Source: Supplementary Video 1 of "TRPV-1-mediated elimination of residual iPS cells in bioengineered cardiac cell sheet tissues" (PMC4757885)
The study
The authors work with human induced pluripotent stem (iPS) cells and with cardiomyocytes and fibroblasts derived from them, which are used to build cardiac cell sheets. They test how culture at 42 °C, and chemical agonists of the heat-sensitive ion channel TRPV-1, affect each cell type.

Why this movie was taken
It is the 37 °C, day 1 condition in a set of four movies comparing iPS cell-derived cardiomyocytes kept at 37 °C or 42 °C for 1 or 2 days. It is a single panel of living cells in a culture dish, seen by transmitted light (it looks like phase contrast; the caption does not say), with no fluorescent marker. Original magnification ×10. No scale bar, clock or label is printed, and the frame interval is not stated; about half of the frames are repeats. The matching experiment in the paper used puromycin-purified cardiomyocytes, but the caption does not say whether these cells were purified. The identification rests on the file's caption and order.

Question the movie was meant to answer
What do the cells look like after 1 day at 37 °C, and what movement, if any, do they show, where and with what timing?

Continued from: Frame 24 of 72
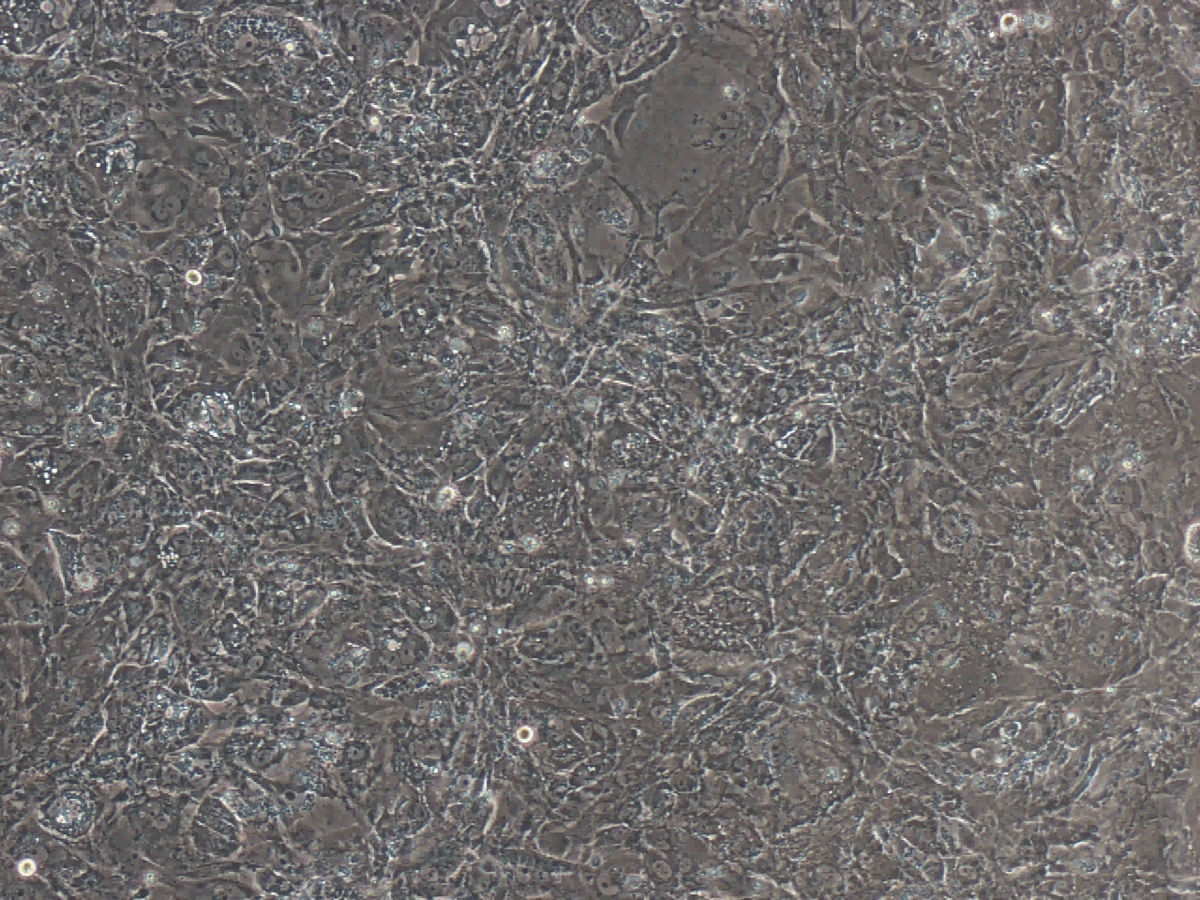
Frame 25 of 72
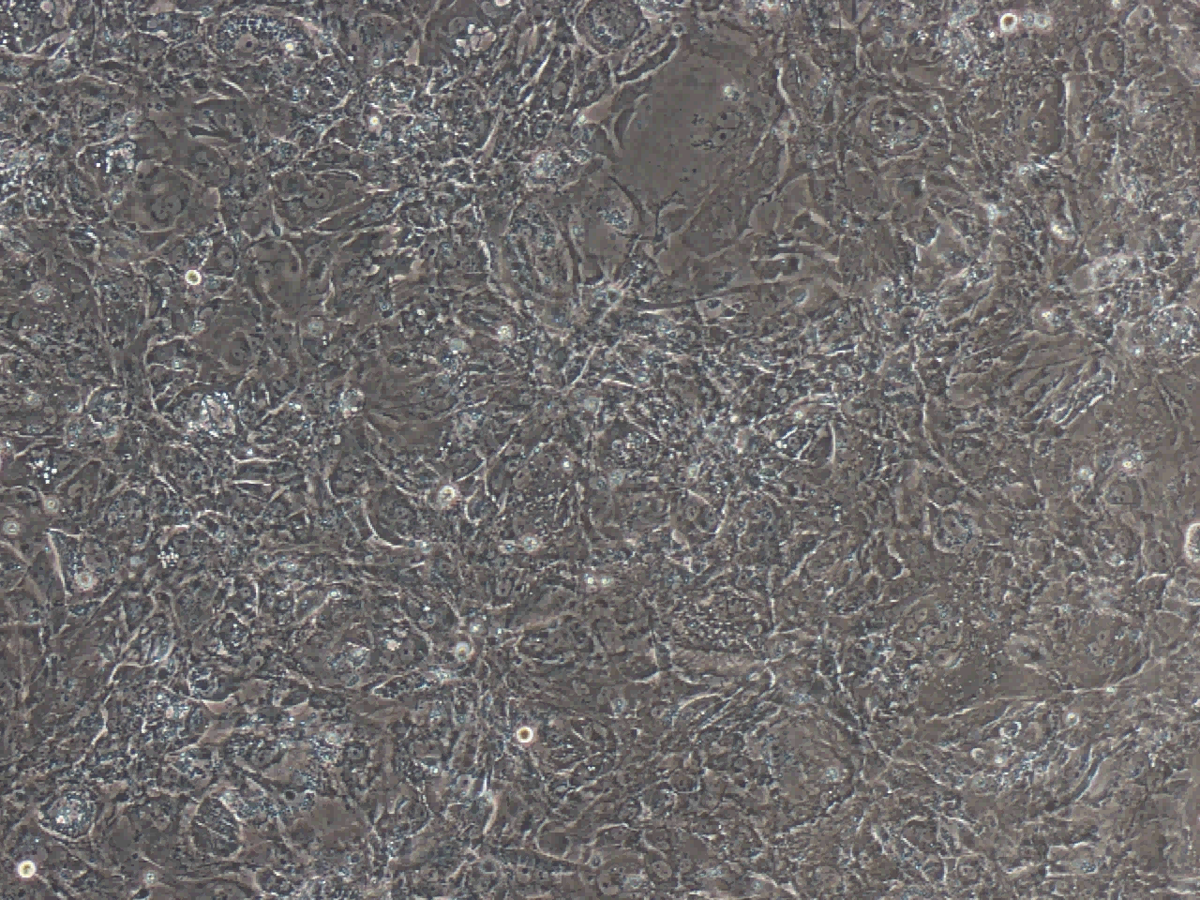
The contraction reaches its peak. All over the layer the patches that began to pull in the last frame move further in the same directions, gaining about another third of their displacement. The central granular cells are drawn tightest, the refractile bodies among them are carried along, and the droplet-laden cell shifts slightly with its neighbours. The broad, smooth area and the tight droplet cluster stay in place.

The deepening pull is the phase in which cross-bridges recruited by calcium shorten the myofibrils against the stretch of the surrounding cells, although neither calcium nor sarcomeres are resolved. The map of movement closely repeats that of the first beat, so the contraction follows the structure of the layer and is not a chance disturbance. Neighbouring cells remain in contact and none newly rounds up.

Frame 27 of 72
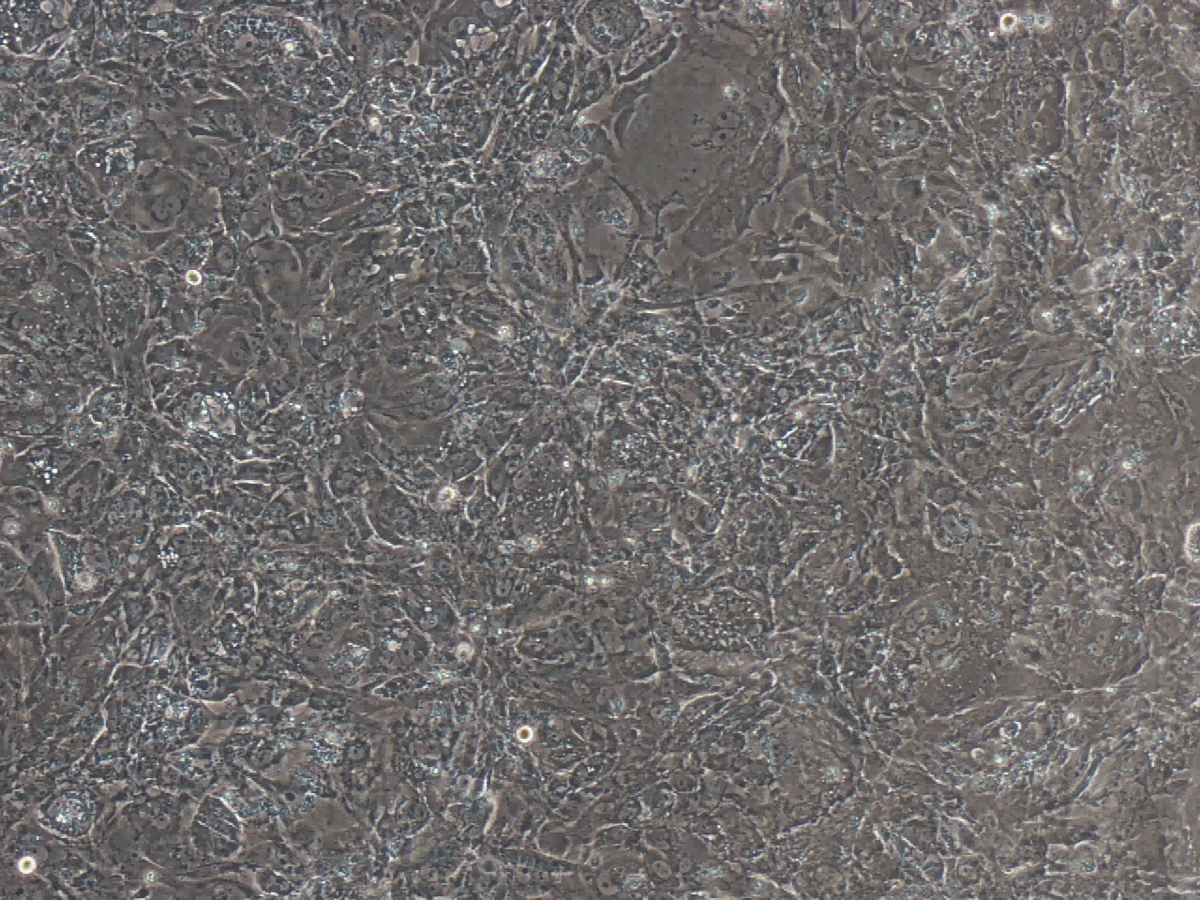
The layer holds its contraction for one more frame and then relaxes sharply. In frame 26 the patches are still near peak; in the next frame they return together to about a third of it. The refractile body beside the droplet-rich cell moves back inward, the central granular cells spread apart and the large droplet-laden cell follows its neighbours back. Groups in all parts of the view release in the same frame, while the broad, smooth area does not move.

The short plateau probably reflects calcium staying high enough to keep cross-bridges cycling, and the sudden release its removal by SERCA and the sodium-calcium exchanger, with stretched neighbours supplying the recoil. In the first beat the recoil began straight after the peak; part of that difference could come from where the frames happen to fall in each beat. Contacts hold throughout.

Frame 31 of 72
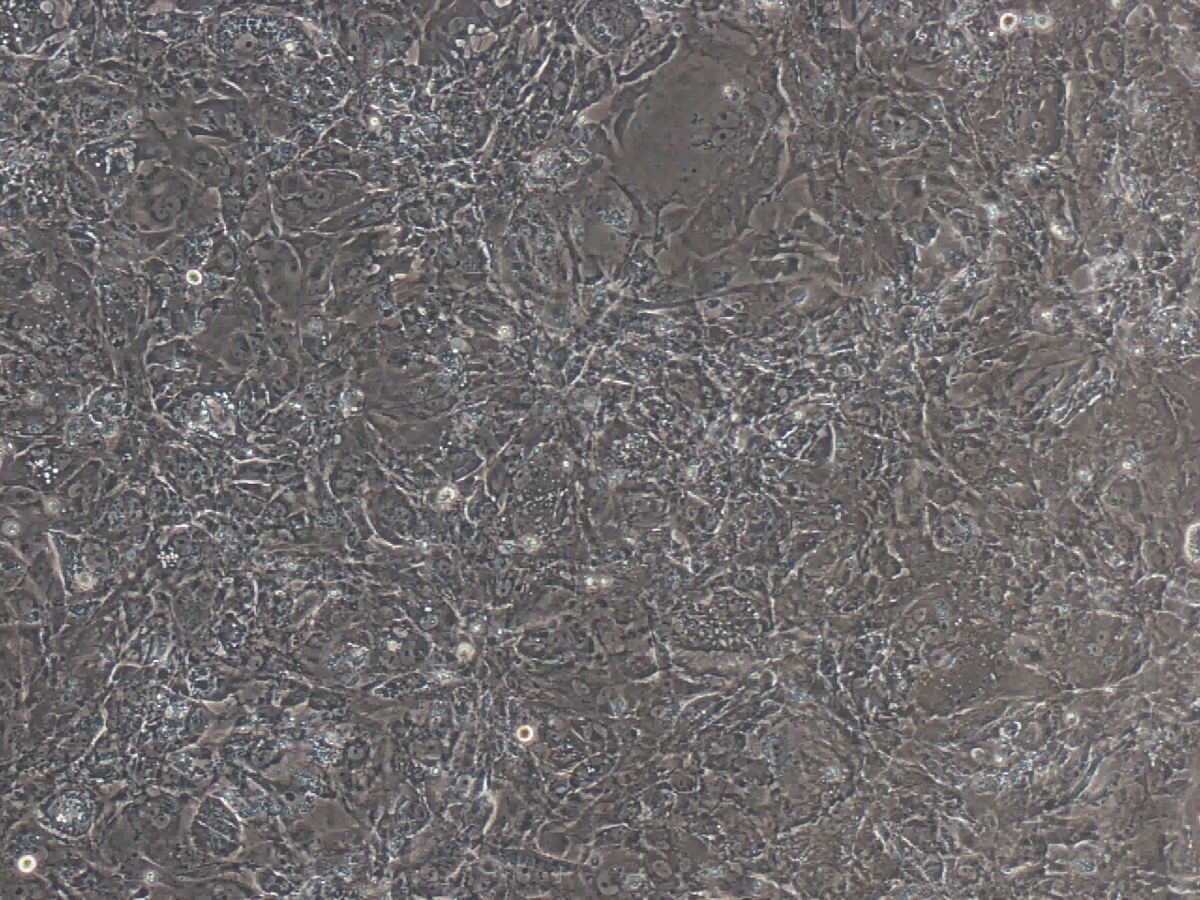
The sheet finishes relaxing and returns to rest. The contracted patches still held about a third of their displacement at the start of this interval; they creep back over the next steps and by frame 31 almost none is left. The central granular cells, the paired granules and the refractile bodies regain the spacing they had before the beat, and no new pull begins. The broad, smooth area has not moved.

Two complete cycles have now followed the same course, a rapid pull, a short peak and a return that is fast and then slow, each ending at the same resting arrangement. The cells are probably back in mechanical diastole with calcium low and the myofibrils disengaged. Full recovery after each beat also indicates that the cells pull elastically through their contacts and adhesions without tearing or slipping. No cell newly rounds up.

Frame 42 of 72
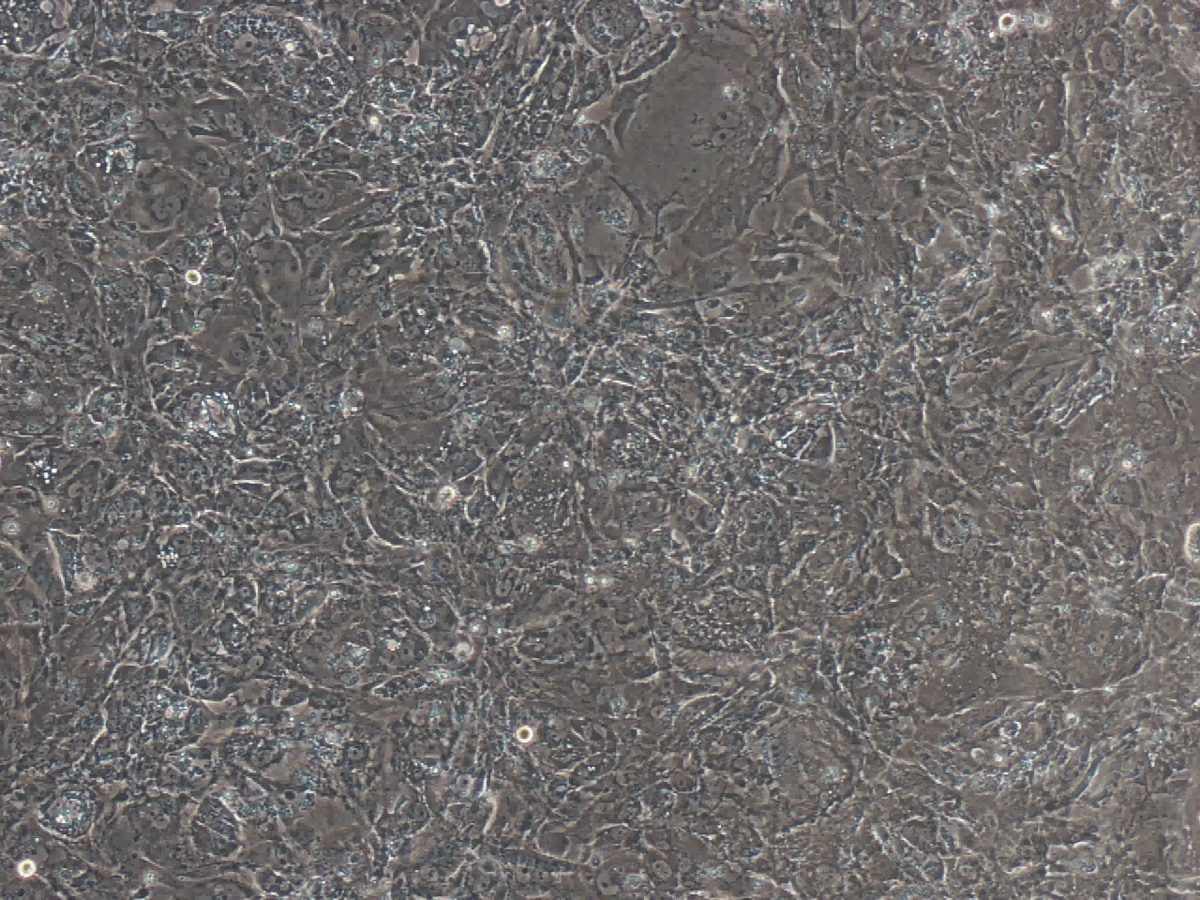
The layer contracts for the third time, again all together. It is motionless through frame 41; then, in a single frame, the patches that pulled before reach more than three quarters of their peak displacement. The central granular cells draw inward, the paired granules and the large droplet-laden cell are pulled along a little, and the refractile body beside the droplet-rich cell is carried outward. The broad, smooth area stays still, which argues against movement of the dish.

The three onsets are 17 and 18 frames apart, so the rhythm is regular. Such spacing fits one pacemaker-like group, inside or outside the view, that drives the connected cells through gap junctions; groups beating independently would be expected to drift out of step. The pacing site itself cannot be picked out, because distant patches begin within the same frame. Contacts hold.

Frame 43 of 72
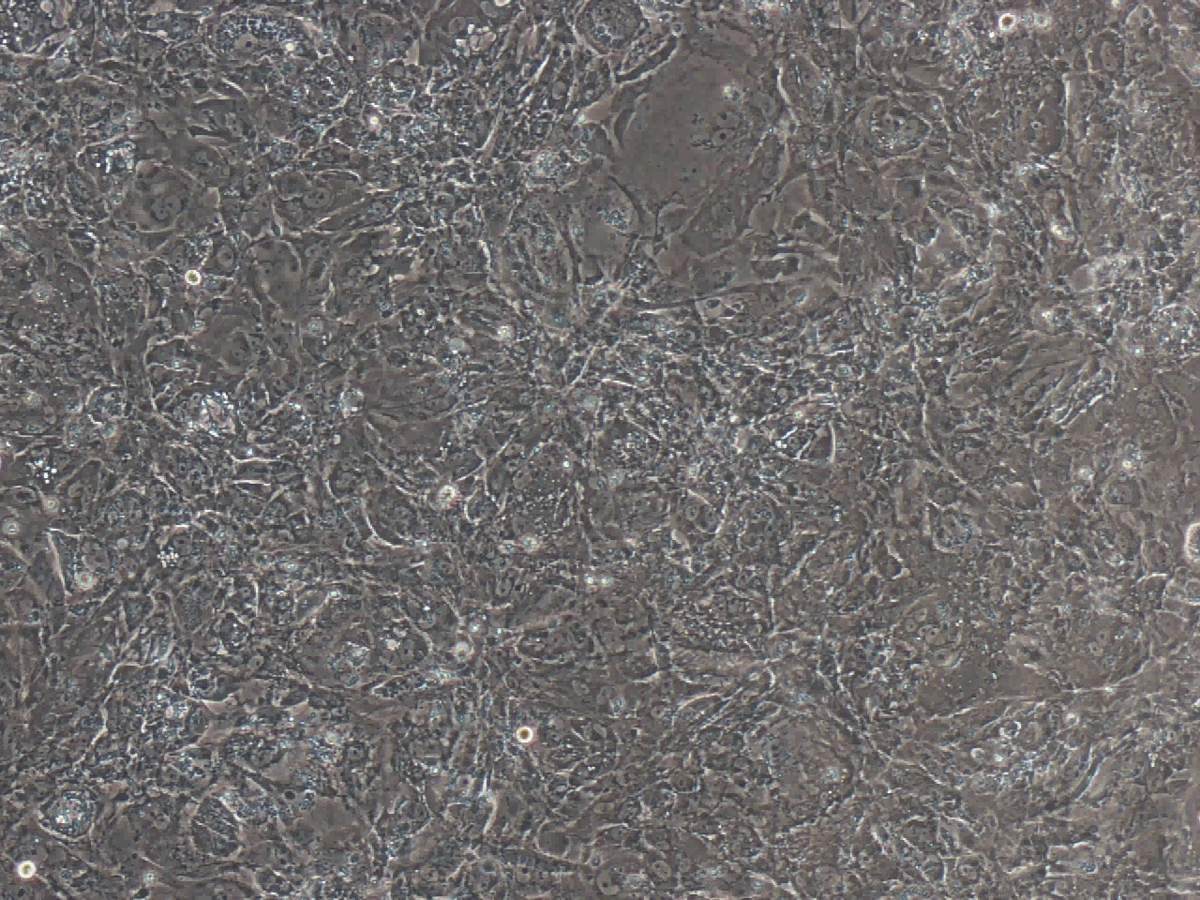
The contraction completes its upstroke. The patches move a little further in the same directions and reach their peak, so most of the shortening was already done in the previous frame. The central granular cells are drawn in most visibly, and the refractile body beside the droplet-rich cell moves slightly further outward. The displacement map matches those of the two earlier beats: the same groups pull, by about the same amount, toward the same local centres.

Similar strength from beat to beat suggests that the cells refill their calcium stores and return to the same resting length in each rest, although calcium is not imaged. No delayed pull appears in the cells that stay still, including the broad, smooth area, so they are probably not late responders but passive, non-contractile or firmly anchored cells. Contacts hold and no cell newly rounds up.

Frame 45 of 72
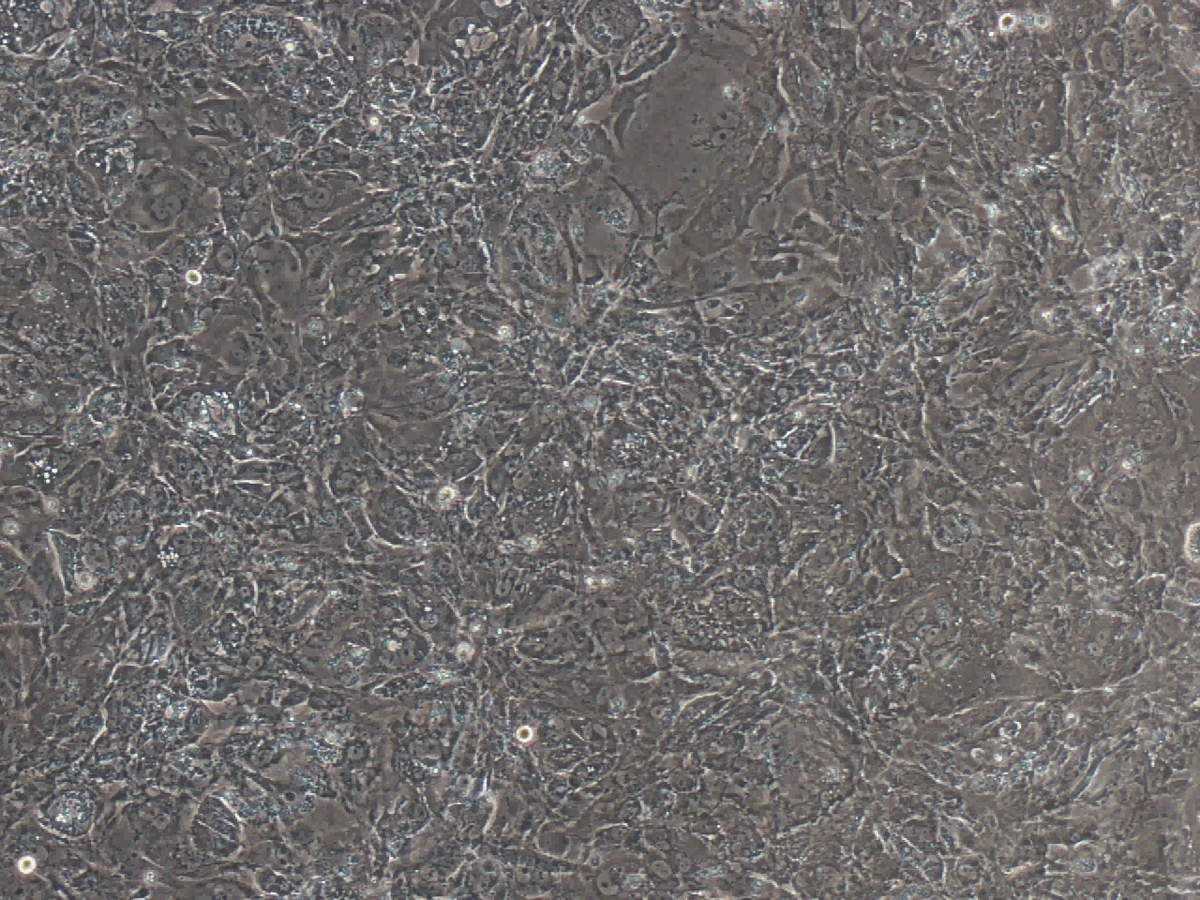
The layer holds near its peak for one frame and then relaxes. In frame 44 the patches have lost almost nothing; in the next frame they fall back together to about a quarter of their peak displacement. The central granular cells spread apart, the large droplet-laden cell and the paired granules slide back, and the refractile body beside the droplet-rich cell moves inward. The broad, smooth area remains still.

The release comes 18 frames after the matching release of the second beat, so the length of the contraction as well as its onset is keeping time. Calcium is probably being cleared by SERCA and the sodium-calcium exchanger in all the connected groups at nearly the same moment, with stretched neighbours drawing the cells back. Passive cells lying between contractile groups are probably being stretched and released each time without shortening themselves. Contacts hold.

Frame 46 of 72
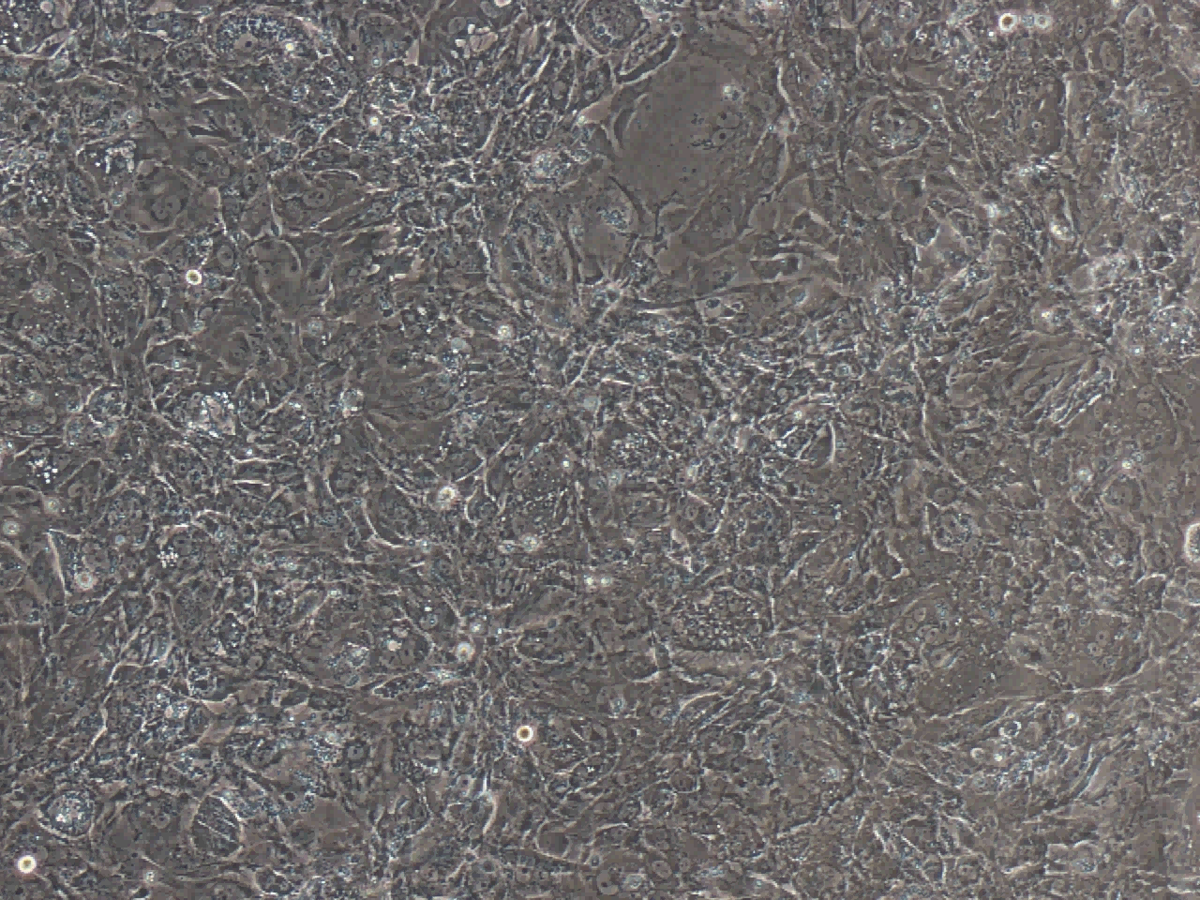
The sheet nearly completes its relaxation in this step. The contracted patches drop from about a quarter of their peak displacement to roughly a tenth, and the refractile body beside the droplet-rich cell makes only a last small inward move. The central granular cells and paired granules settle close to their resting spacing. Sharper granules across the view come from a refresh of the compressed image and do not mark a change in the cells.

The fast recoil is over, as fits myofibrils that have let go and neighbours that have little stretch left to give back. Cytosolic calcium is probably low again and the layer is entering its third rest. The cells end this beat in almost the same places as after the two before it, so repeated pulling is not displacing or loosening them. Contacts hold.

